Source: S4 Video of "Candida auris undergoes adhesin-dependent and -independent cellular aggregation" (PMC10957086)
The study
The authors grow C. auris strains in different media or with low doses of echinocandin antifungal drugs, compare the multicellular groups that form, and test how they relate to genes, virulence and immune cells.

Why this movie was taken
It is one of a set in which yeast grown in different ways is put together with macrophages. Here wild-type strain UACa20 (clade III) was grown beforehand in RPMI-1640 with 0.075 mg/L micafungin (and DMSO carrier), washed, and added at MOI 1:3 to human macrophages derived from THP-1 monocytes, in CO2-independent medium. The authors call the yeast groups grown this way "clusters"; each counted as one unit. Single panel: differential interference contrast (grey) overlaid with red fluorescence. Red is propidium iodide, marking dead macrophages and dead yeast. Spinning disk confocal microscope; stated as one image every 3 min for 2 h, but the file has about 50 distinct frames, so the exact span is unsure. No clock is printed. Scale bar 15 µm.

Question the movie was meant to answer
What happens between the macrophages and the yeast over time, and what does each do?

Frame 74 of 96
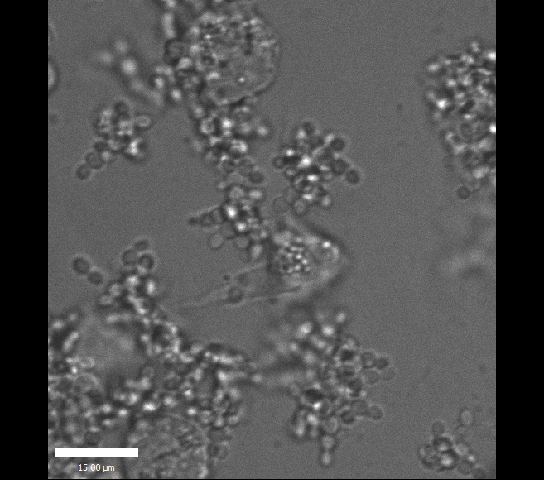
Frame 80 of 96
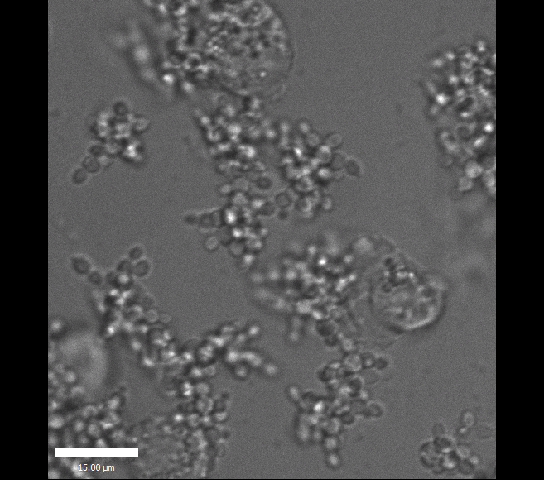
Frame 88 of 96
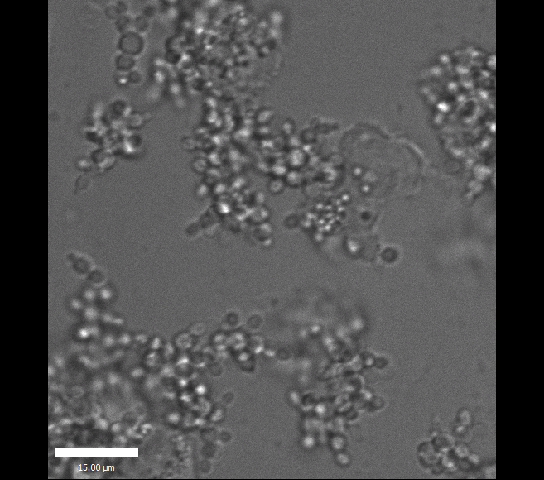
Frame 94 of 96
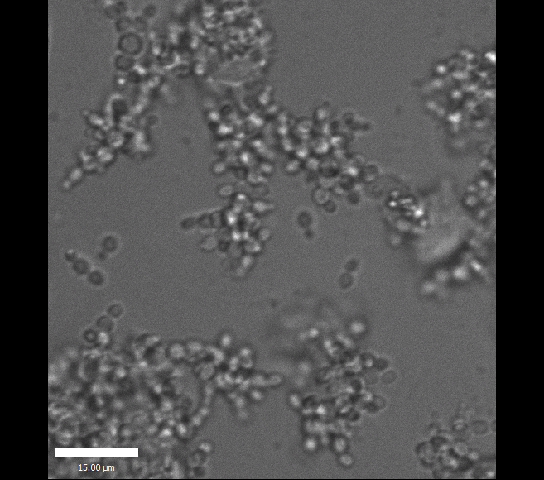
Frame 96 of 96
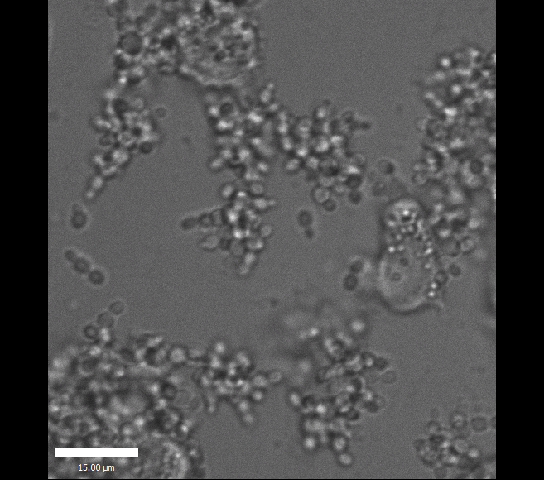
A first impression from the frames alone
The macrophage spreads widely over a cluster, then abandons it within a few images. Seen: at frames 80–82 the macrophage flattens into its broadest thin sheet over the branched yeast. By frame 85 its body and granules are off them, and by frames 87–88 it is spread beside another cluster. The same reach, spread and release pattern occurs in shorter form around frames 26–37 and 71–74. Established: targets too large or badly shaped can cause frustrated phagocytosis, often with prolonged spreading. Inference: here the cell gives up quickly and moves on, so there may be an abort step, perhaps because branched yeast never give a continuous surface for the cup to close on. This repeated cycle could be the real phenotype, instead of simple failure to bind.

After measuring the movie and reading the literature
Macrophage briefly covers a yeast cluster, then leaves
In one event, a single macrophage spread over part of a branched clump of drug-grown Candida auris and moved to the next clump two or three images later without swallowing it, while four other macrophages that could be followed on large clumps stayed with theirs.

What stands against the strong claim comes first. Spread-and-quick-leave was seen once, in 1 of 5 macrophages that can be followed on large yeast groups in S4 and S3; the other 4 kept their yeast while visible. The tests needed for an abort step, namely 3D cup imaging and dwell time against size and branching, cannot be run on one optical plane at minutes per image. The tracking test of whether the macrophage pulled the branch was run and did not show it.

Candida auris grown with a little micafungin forms branched clusters because daughter cells stay joined. The movie asks what macrophages do with them. The 96 frames hold 50 distinct images, so the event is five images. The macrophage is compact at f76, touches a branch at f78, spreads at f80, is a thin sheet about 32 um wide at f82, and by f84 has its body and granules at the next cluster. Figure panels give about 3.65 min per image, though the last two printed times do not fit. The visit lasted roughly 10 min, perhaps twice that.

The yeast under it changed too. The upper texture edge shifted by up to 14 um and the branch left focus while neighbours stayed sharp. But patches could not be followed: 0 of 27 matched at f78-80, against 36 of 43 in the lower part of the same cluster. The branch was locally rearranged or tilted; a pull is inference only. The branch also matched poorly before contact.

The cited repeats fail. At f8-43 a macrophage stays among clusters for about 65 min. The mobile cell's identity through the mid-movie crowd is uncertain. It was equally long at f74 without covering the branch, so the wide sheet may be ordinary locomotion.

Two small yeast groups examined in S1 and S5 were taken in within a few images. This fits size or connectedness as the obstacle, but growth conditions also differ and nothing isolates branching.

The paper already reports that macrophages interact with clusters but cannot engulf them, and Fig 9B follows this cell before and after the event. Frustrated uptake of long C. albicans hyphae is known, often with prolonged holding, and macrophages extend along one large target, stop and turn to another in microneedle experiments. What is left is one undescribed short visit. The best account is failed uptake by a motile cell; the cause of leaving is untested.

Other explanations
1) Active abort step caused by branched geometry (first reader), about 10%. For: fast departure f82-84. Against: the same movie has about 65 min on similar clusters; 4 of 5 macrophages stay; no cup marker, no shape series.
2) Plain migration past or over the cluster, with the sheet as leading or trailing lamella, about 20%. For: body stays beside the branch; equally long at f74; crosses gaps repeatedly. Against: yeast at the contact site are rearranged as it passes, suggesting adhesion.
3) Partial success, a few yeast taken or broken off, about 10%. For: 2-3 yeast on a thin extension f82-90. Against: a pair was already beside the cell at f76-78; yeast are left free behind it.
4) Artefact: duplicates explain the frame count but not the event; drift is excluded by three control regions and focus drift by the sharp static neighbour.

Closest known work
Nearest: PMC10957086 (source, opened): same movie, same failure to engulf, and Fig 9B shows this cell before and after the event. Left as new: only the undescribed short visit, n=1.
PMC3305454 (opened): C. albicans hyphae over 20 um, phagocytosis 'frequently frustrated'. Same: over-large fungus. Differs: hyphae.
PMC5897098 (opened): partly internalised hyphae with an actin cuff stable for at least 90 min. Differs: retention, not release.
PMC13117700 (opened): macrophages extend along an opsonised microneedle, saturate or retract, and reverse toward a second needle. Same: extend, stop, turn to another large target, without completing the first. Differs: antibody-coated glass, controlled presentation, no yeast. It makes the switch itself a known behaviour.
PMC8053999 (opened): macrophages fold hyphae by actomyosin and may exert like forces on other cargo. Differs: folding with uptake; no force is established here.
PMC5715939 (opened): slower macrophage migration in biofilm.
PMC9589029 (opened): uptake time courses; no abandonment in passages returned.
PMC2850372 (opened): particle attachment depends on size and shape; internalisation excluded.

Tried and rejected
A measured 14 um pull, claimed in my first draft, is withdrawn: a check matched 5/25, 0/27 and 4/28 branch patches against nearly all control patches. Whole-cell segmentation was not attempted, the sheet being almost invisible on yeast; extents are by eye. The first drift check by phase correlation was unreliable; a check replaces it. The repeats at f26-37 and f71-74 were rejected as short cycles. Growth of the left cluster (3270, 3585, 4074 at f76, 86, 96) shows no clear burst for a 102-min gap, too rough to settle the labels. Extra searches gave no report of quick abandonment of yeast clusters; PubMed Central open titles and abstracts only.

